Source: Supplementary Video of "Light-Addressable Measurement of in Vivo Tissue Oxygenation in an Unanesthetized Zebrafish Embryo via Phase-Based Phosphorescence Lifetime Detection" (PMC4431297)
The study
The authors build a projector-based system that shines patterned, modulated light on chosen regions of a living zebrafish embryo and reads tissue oxygen from the lifetime of an injected phosphorescent probe, Oxyphor G4.

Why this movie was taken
It shows the probe injection step. A 48 h post-fertilization embryo, dechorionated and held in 0.8% low-melt agarose, is injected with a glass microneedle under a stereomicroscope. The target is the circulation valley, the area where venous blood from trunk and tail runs over the sides of the yolk before returning to the heart. Single panel, transmitted light; magnification differs between parts. Green is presumably the 200 µM Oxyphor G4 solution (the paper does not state its colour). Printed labels mark heart, circulation valley, cardinal vein and dorsal aorta. Strain, volume injected here (4.6–18.4 nL were tested), frame interval and scale are not given.

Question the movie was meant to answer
Where does the dye go after injection at this site, and how soon?

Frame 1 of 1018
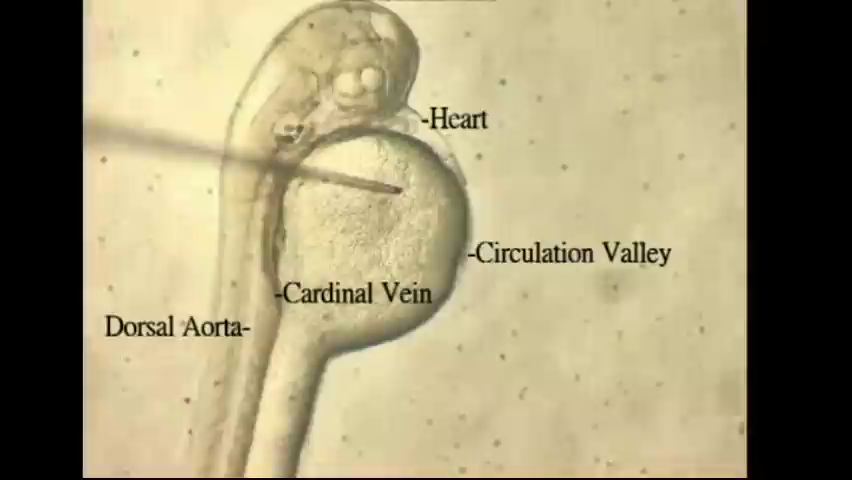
This zebrafish embryo, at 48 h, runs a single closed circuit of blood. The heart sits between head and yolk and pumps blood out through the aortic arches into the head and the dorsal aorta. Blood returns from trunk and tail through the cardinal vein, then crosses the yolk in the circulation valley, a broad, shallow venous channel (the common cardinal vein in other descriptions) lying just under the thin skin and emptying into the heart's inflow. This makes it a useful entry point: a probe placed there should reach the heart within a few beats and then the arteries. Oxyphor G4 must spread this way before its phosphorescence lifetime can report oxygen throughout the embryo. The test is whether dye follows that route, or instead stays in the yolk or leaks into the space around the heart.

The embryo is now in its pre-injection state. The needle's tip lies over the yolk, but a single focal plane cannot show whether it has entered the vessel. No dye is visible in the yolk, heart or trunk, so this is the baseline. The body and eyes are almost free of melanin, unusual for this age, probably from a pigment mutation or chemical block, and this leaves the vessels easy to see. A still frame cannot show heartbeat or flow.

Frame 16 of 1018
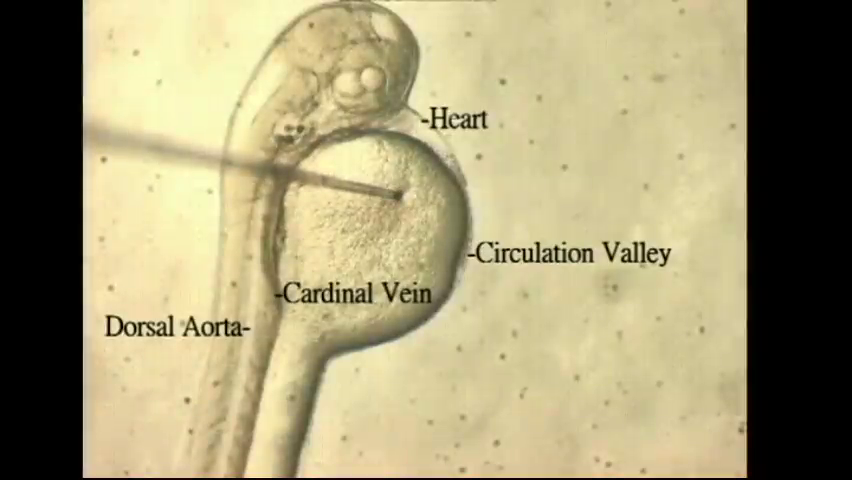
The embryo is still undosed: no dye shows at the needle tip, over the yolk, in the heart or along the trunk vessels, so any probe that appears later can be timed against this baseline. The needle tip has shifted slightly across the yolk and its end now looks sharper. The operator is probably bringing it down onto the thin skin over the circulation valley, but whether it has pierced the vessel still cannot be told.

The yolk surface around the tip gains contrast gradually while keeping much of its pattern, so the grain is more likely the yolk's own granular texture coming up in the image than blood cells, which would be replaced as they flowed. A faint reddish tint beside the tip was already present in the first frame and is stronger than over the tail-side yolk. A thin layer of blood in the valley is one explanation, but nothing moves through it, so flow is not demonstrated. The yolk keeps its smooth outline, with no sign of rupture or leaking yolk.

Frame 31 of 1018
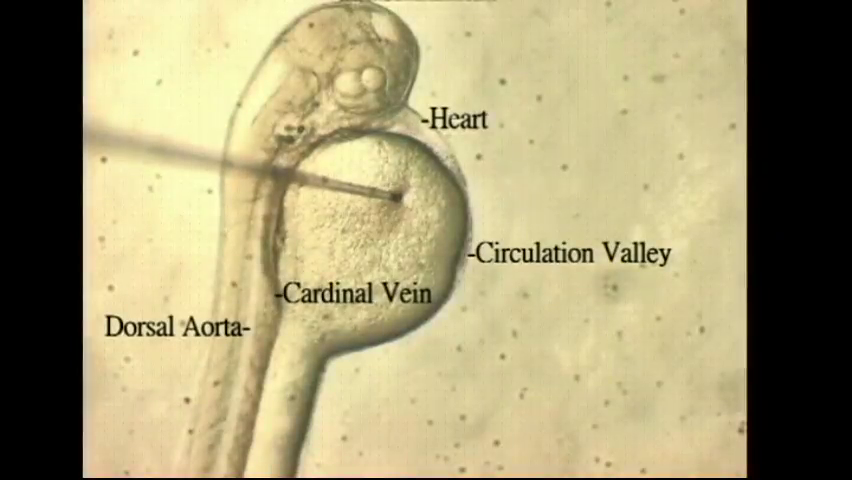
The embryo remains undosed, with no probe visible around the needle tip, in the heart or along the trunk vessels. The tip barely moves, and the yolk and body hold their positions, so the needle is probably resting against or just inside the thin skin over the valley. A small pale spot persists just ahead of the tip, perhaps where the skin is dimpled and bends the light, but this does not show that the vessel has been pierced.

The faint haemoglobin-like tint stays in the same patch beside and tailward of the tip, at a steady strength, so there is no sign of bleeding or of cells held up by the needle. The fine grain in this patch largely keeps its places, which points to fixed yolk texture rather than a passing stream of cells. A thin sheet of blood could still supply the tint, but no cell can be followed toward the heart, so flow is unproven.

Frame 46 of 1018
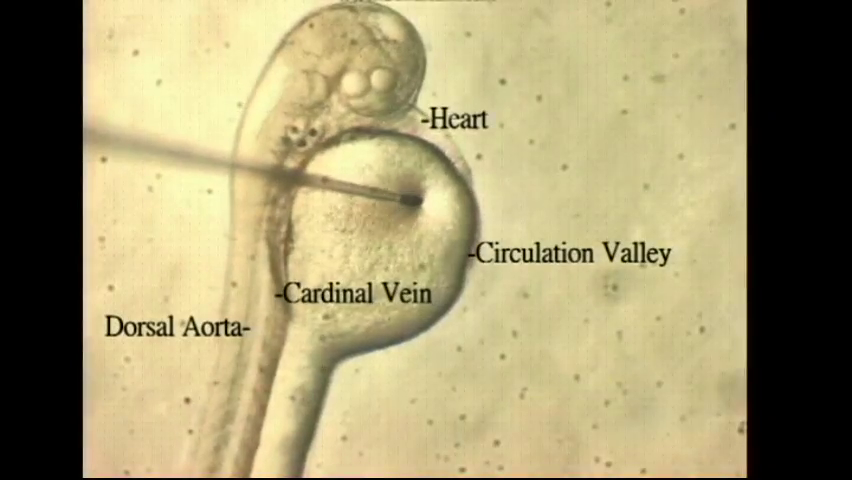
The embryo's skin and yolk are now yielding to the needle as a soft, elastic whole. The tip advances toward the heart-side and ventral edge of the yolk, and the head, yolk and upper trunk are carried along by roughly half that distance. The rest of the movement goes into a deepening dimple, with a broad bright slope ahead of the tip and shadow behind it. The thin epidermis over the valley is probably still intact and stretching over the fluid yolk, because a pierced skin would be expected to relax back around the glass. The pale spot in the earlier notes now looks like the start of this dent, and "just inside the skin" becomes less likely.

The reddish patch behind the tip darkens as the dent deepens, so part of it is probably shading rather than blood alone. No convincing dye appears in the heart or trunk vessels; a faint tint over the yolk is too weak to count as release.

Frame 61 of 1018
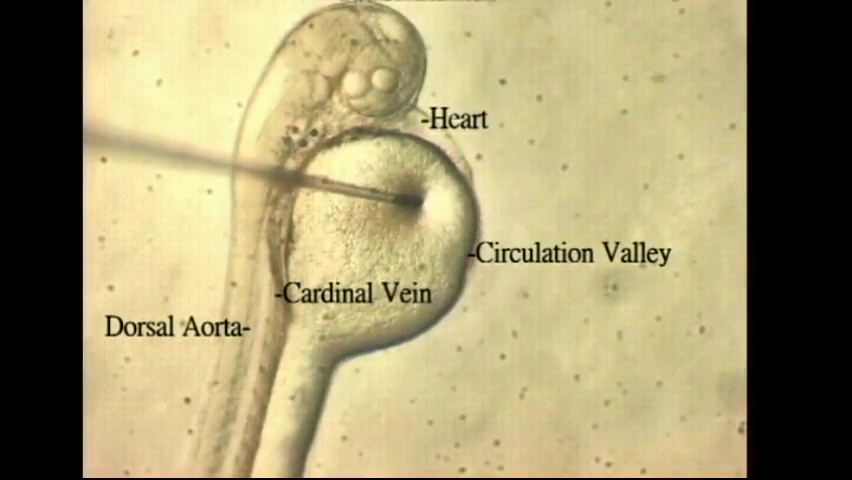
The skin over the yolk is still giving way without visibly breaking, and the load is now more local. The dent steepens gradually: shadow spreads round the tip and onto the head-side yolk, where faint lines radiate toward the margin, while the tip and body barely shift sideways. The needle is therefore probably pushing mainly down into the yolk. The lines suggest the thin epidermis and underlying yolk surface are being drawn tight toward the tip, although oblique light across the slope could exaggerate them.

The dent shows no sudden rebound, so the skin has probably not been pierced, though a small puncture that stays stretched around the glass would look much the same. The yolk keeps its smooth outline, with no leakage. Pressing on so shallow a venous channel could squeeze blood aside locally, but no blood cells can be followed to test that. No dye is evident in the valley, heart or trunk vessels, so delivery has not visibly begun.

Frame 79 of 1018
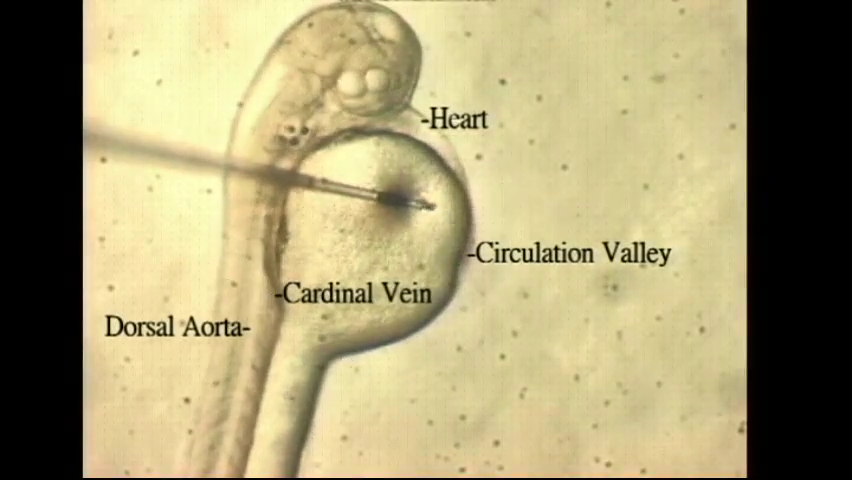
The skin over the yolk has now almost certainly given way, and the tissue is relaxing back along the glass. The needle first presses further, deepening the dent and carrying head, yolk and trunk a little more toward the ventral side, until about frame 71. Then the load drops within a few frames: the tip emerges beyond the dark pit and lengthens into view, while head, yolk and upper trunk slip back toward the needle's shaft. The tip stays nearly in place, even edging forward, so this is elastic recoil of the embryo rather than needle withdrawal. It is the rebound missing until now, and supports the earlier reading that the epidermis was still intact.

The broad bright slope ahead of the tip largely disappears, leaving a compact dark collar around the shaft, probably skin still puckered at the entry site. The tip lies well past it, but could be in the thin venous channel or, having overshot, in the yolk beneath. The yolk outline stays smooth, without obvious leakage or bleeding. No dye is evident in yolk, heart or trunk vessels, so entry precedes visible delivery.

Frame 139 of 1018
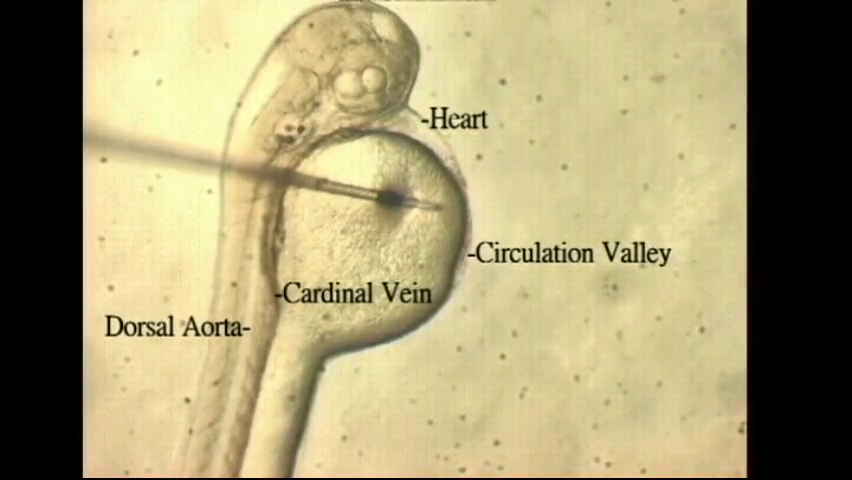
The skin continues to settle around the needle after the puncture, now as a slow creep rather than the earlier quick recoil. The entry collar tightens to a small dark spot and slides back along the shaft, and head, yolk and trunk drift a little the same way. The tip edges forward, so more glass lies beyond the collar. This two-phase relaxation is typical of viscoelastic tissue, and it strengthens the reading that the epidermis was pierced. Faint lines still radiating tailward from the collar suggest some residual tension there.

The tip now looks paler and softer while the yolk surface sharpens, so it may lie below the surface, in yolk rather than the shallow channel; a focus change could look similar. A grainy fringe along the ventral yolk margin is clearer, possibly blood cells in the valley seen edge-on, but none can be tracked. The yolk remains intact, and no dye is visible there or in the heart or trunk vessels.

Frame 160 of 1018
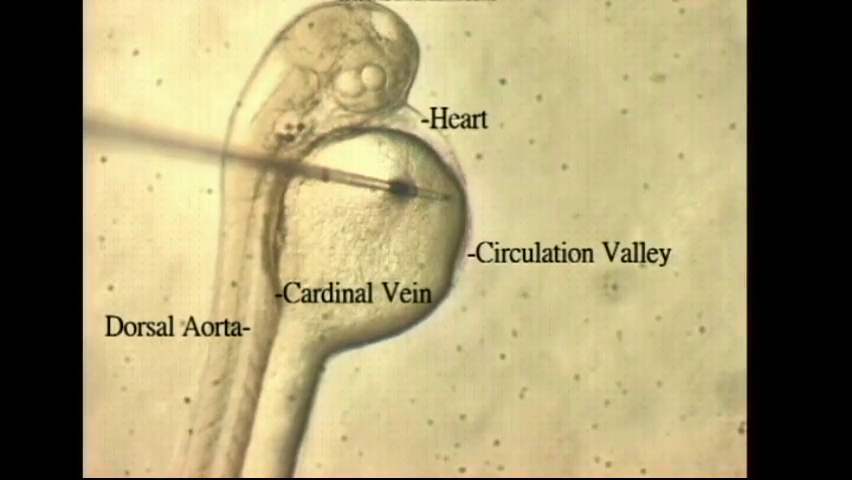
The punctured skin first lets the needle slide through it and is then towed by it. Early in the interval the tip moves further toward the ventral yolk margin while the entry collar stays put, so more glass lies beyond the skin. Near frame 156 glass and collar shift together toward the head and ventral margin in one quick step, while head, trunk and yolk outline move only slightly. The epidermis therefore grips the shaft again and shears locally over the soft yolk, which fits a small hole in elastic skin held closed around the glass. The collar's own shift toward the tip undoes the extra length, so the glass beyond it ends about as long as at the start.

The dent appears to be getting shallower: the collar shrinks and the shadow and tension lines on its tailward side weaken, while fine lines show better on its headward side. The tip fades and then sharpens, so its depth is probably being adjusted, perhaps lifted back toward the shallow venous channel, although focus could contribute. Its compartment, yolk or vessel, remains uncertain. The yolk is not leaking, and no dye is visible in the valley, heart or trunk vessels.

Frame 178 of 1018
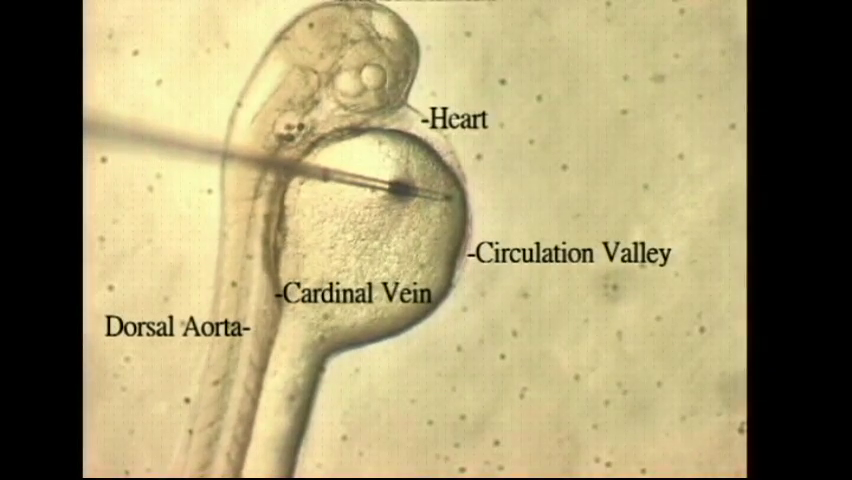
The skin and needle have reached a near-standstill: the entry collar, the glass beyond it, and the outlines of yolk, head and trunk all hold their positions. The towing of the epidermis has therefore stopped, and the skin still grips the shaft without further creep. A faint shadow remains tailward of the collar, so some local tension probably persists.

The tip looks slightly darker and crisper, and the rounded grain over the yolk surface sharpens with it. The two sharpening together fits a tip lying nearer the surface, where the shallow venous sheet runs, but a small focus change or compression would do the same, so vessel versus yolk is still open. Some grains may be blood cells, although none can be followed toward the heart.

A faint tint near the tip is no stronger than the existing shading at the yolk margin. With no dye spreading into the valley, heart or trunk vessels, delivery has not visibly begun, and the yolk is not leaking.

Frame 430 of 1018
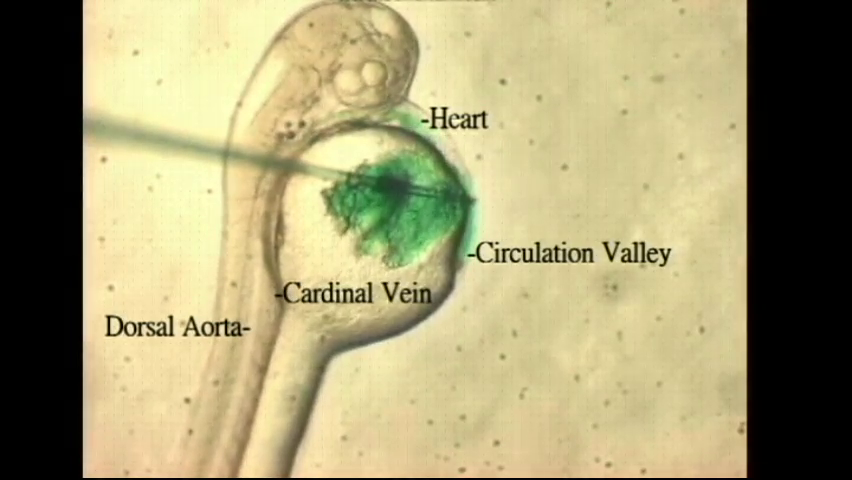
The embryo now holds probe in two compartments that behave very differently. In the yolk, dye leaves the tip near frame 213 as a smooth, rounded bolus that expands fast for about 40 frames. It then grows by further steps, by roughly three quarters in area up to frame 381, and its edge becomes jagged and lobed. The steps suggest repeated injection pulses that split viscous yolk, with no flow to carry the dye away. The tip was therefore most likely in yolk, and the earlier suggestion that it was rising into the venous sheet looks wrong.

From about frame 381 the needle pushes the ventral yolk margin into a point. Dye then appears outside the yolk edge, in the circulation valley, near frame 405, and beside the heart label by about frame 411. The heart region already pulses about once every 20 frames before any dye is released, so this transit takes less than one beat. By frames 419 to 425 a fainter tint runs along the head-side yolk margin, leading away from the heart. This order suggests that the tip broke through the yolk into the valley from within, and that venous flow, perhaps helped by injection pressure, carries dye heartward. Dye in the pericardial space could look similar. The trunk vessels show no clear dye, so systemic delivery is not yet shown.

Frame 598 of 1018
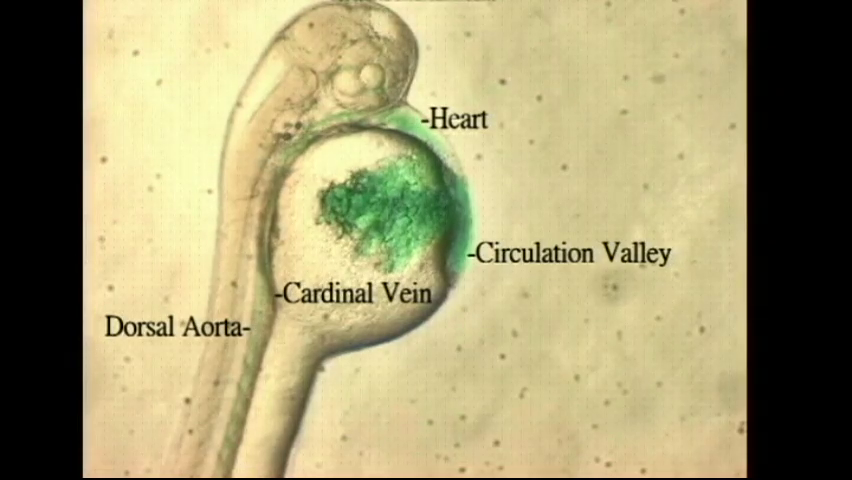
The embryo's circulation is now probably carrying probe well beyond the injection site. The tint advances in order from the heart along the head-side yolk margin, behind the yolk by about frames 450 to 460, and down the ventral trunk to the edge of view by roughly frames 515 to 545. This first filling runs tailward, the direction of arterial flow and opposite to normal return in the cardinal vein, so the dorsal aorta is the likelier path. The front keeps advancing, and the trunk tint keeps strengthening, after the needle leaves the yolk near frame 475, so injection pressure alone is a poor explanation. Aorta and vein still lie too close to separate here, and backward filling of the vein or tissue spaces is not excluded.

Beside the heart label the dye-rich patch swells and shrinks in a regular cycle, as a beating chamber would. The valley crescent roughly doubles in width with the needle out and the yolk margin becoming indented, so fluid probably distends the vein or collects beneath the skin. No plume escapes into the agarose, suggesting the puncture has closed well. The yolk patch stops growing and keeps its lobed outline, a trapped, non-circulating deposit that could bias oxygen readings over the yolk.

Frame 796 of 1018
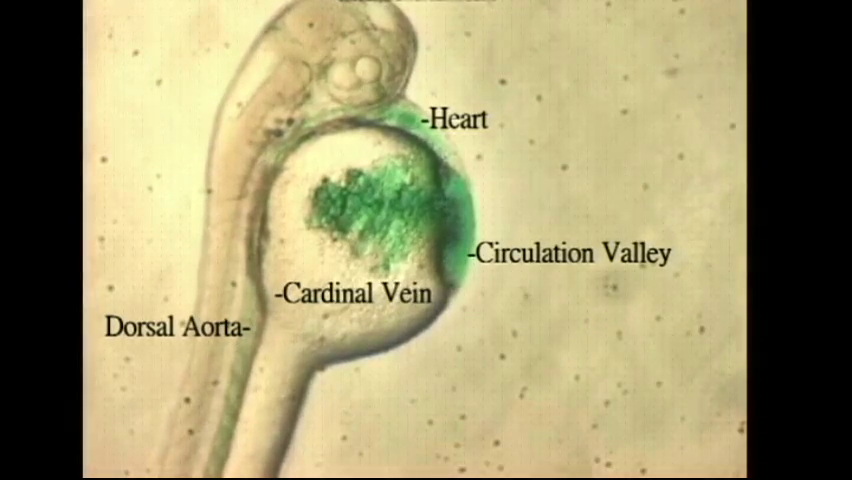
The embryo has passed from delivery to slow redistribution: probe persists beside the heart and in the ventral trunk band, and builds up slowly in the valley. The crescent deepens by about 15% between frames 597 and 701, while embryo scale is steady and the yolk deposit keeps its area. After about frame 719 the whole embryo shrinks slightly and then enlarges, so much of the later deepening is magnification. Freely flowing blood should dilute a bolus, so denser dye here than in the trunk suggests sluggish pooling. Some may lie outside the vessel, beneath the skin or around the heart, which weakens my earlier reading of simple venous distension.

Near the heart, the compact dye-rich patch sharpens and fades about once every 28 to 30 frames, while the yolk margin beside it holds still. So regular a cycle is almost certainly the heartbeat, and it is slower than the roughly 20-frame cycle before injection, unless playback speed changed. The trunk band persists with little further strengthening, and aorta and vein remain inseparable. The yolk deposit keeps its ragged form, still largely trapped.

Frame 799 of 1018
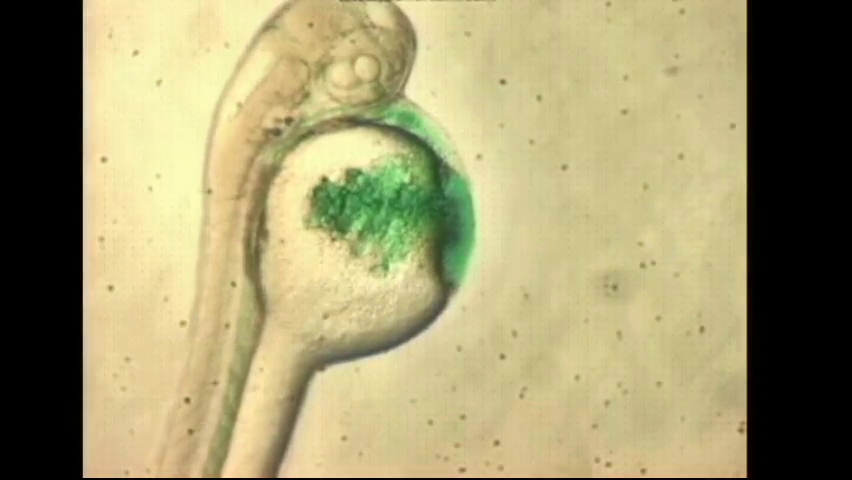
The embryo's probe distribution is essentially unchanged over these three frames. The dense valley crescent, paler heart-region dye, faint ventral trunk band and ragged yolk deposit all persist, as expected if redistribution is now slow compared with a heartbeat.

Near the heart, the dye-rich patch looks marginally wider and sits inside a paler tinted zone reaching the skin. The patch is probably blood in a chamber or the inflow tract, where a thicker column of dye absorbs more light. The paler zone could be a thinner venous layer or probe leaked into the pericardial space. The patch's change is too small to count as a beat. With the labels gone, the yolk surface near the trunk is visibly free of dye, so the deposit remains confined toward the valley side. The trunk band still cannot be split into aorta and vein, so arterial delivery remains inferred.

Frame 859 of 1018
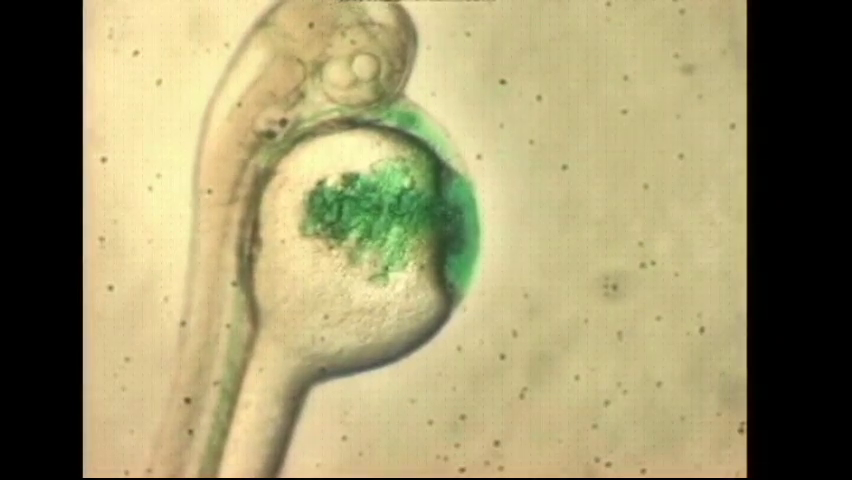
The embryo's probe distribution holds steady. Eye, yolk, dye patch and valley crescent all look six or seven per cent larger early in the interval and then stay that size. Such uniform scaling is a change in magnification, not swelling, and most of the deeper-looking crescent is not new accumulation.

With scale allowed for, the yolk deposit keeps the same lobes and gaps, and the tailward yolk stays clear. The dye is therefore held in viscous yolk rather than mixing. Oxyphor G4 does not cross membranes and works with or without albumin (PMC4549327), so confinement in clefts is a simpler explanation than binding to yolk protein. The valley dye still presses against an indented yolk margin, as expected of a stagnant pool or leaked fluid beneath the skin.

Near the heart, the compact patch again blurs and sharpens, at intervals near 30 frames as before, while the yolk deposit keeps its form, which favours a beating chamber. Thin, faintly tinted lines behind the eye may be head vessels carrying probe, but they are too weak to prove arterial delivery, and the ventral trunk band has not clearly strengthened.

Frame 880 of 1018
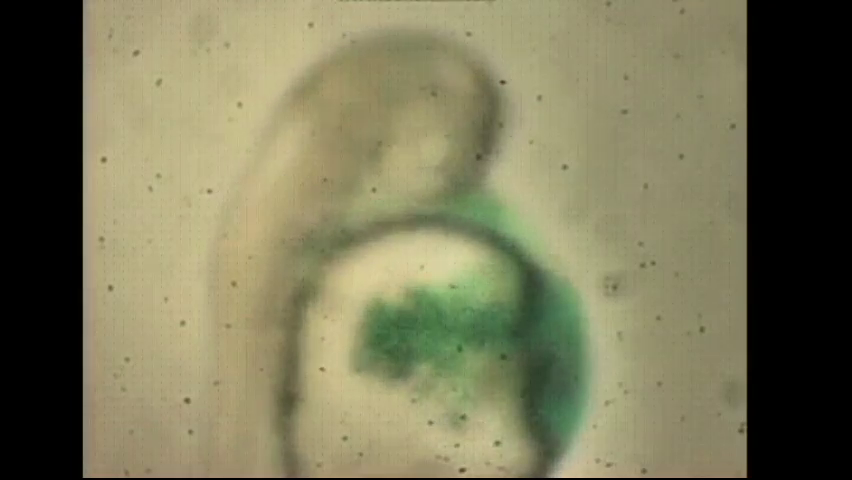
The embryo shows no new movement of probe that can be separated from changes in view. Between frames 869 and 871 the picture jumps at once to about 1.3 times the magnification in dimmer light, so the recording was probably interrupted and an unknown time may have passed. The focus then drifts away, so the larger, softer dye areas and the deeper tint do not show diffusion or accumulation. Eye, yolk margin and deposit all blur together, whereas spreading dye would soften its own edges while the anatomy stayed sharp.

While still recognisable, the yolk deposit keeps its lobes and gaps at the larger scale, as expected if yolk holds it without mixing. It still reaches the valley-side yolk margin, directly opposite the dense crescent. That alignment fits the proposed needle track from yolk into valley, though a flat view cannot show whether the two pools connect.

The paler dye between head and yolk remains, but the compact patch can no longer be separated from it, so heartbeat cannot be assessed. The ventral trunk band is blurred or out of view, leaving arterial delivery untested here.

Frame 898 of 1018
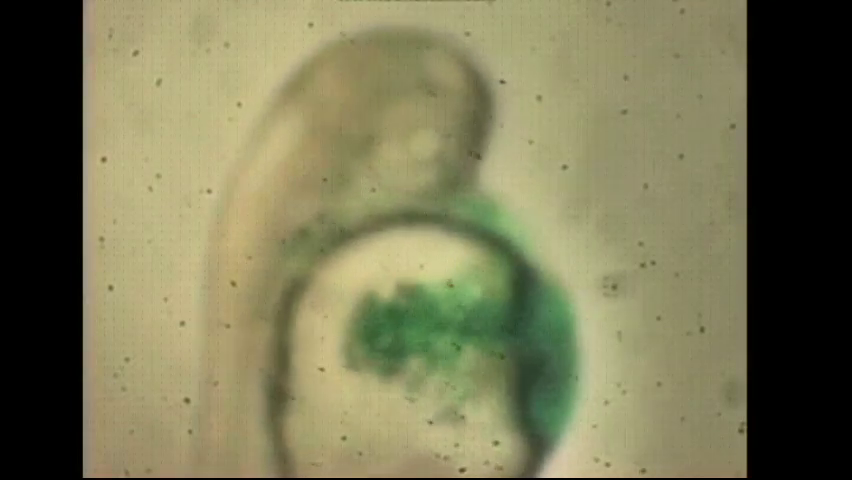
The embryo's probe pools show no resolvable redistribution. As focus returns late in the interval, the yolk deposit regains the same ragged lobes and gaps, confirming that its earlier softening was optical. Dye mixing through the yolk could not have sharpened again. Within the patch, denser clumps now stand apart from paler channels, which fits injected fluid caught in clefts between yolk masses.

The valley crescent keeps its width and its indented yolk margin, so this pool is neither draining toward the heart nor visibly growing. The dark yolk edge between deposit and crescent is largely refraction and cannot show whether the puncture linking them has sealed.

A faint, grainy tint along the head-side and trunk-side yolk margin fits the earlier route behind the yolk, but could be in vessel or tissue space. The paler wedge beside the heart persists without a distinguishable beating chamber, so pumping and arterial delivery remain untested here.

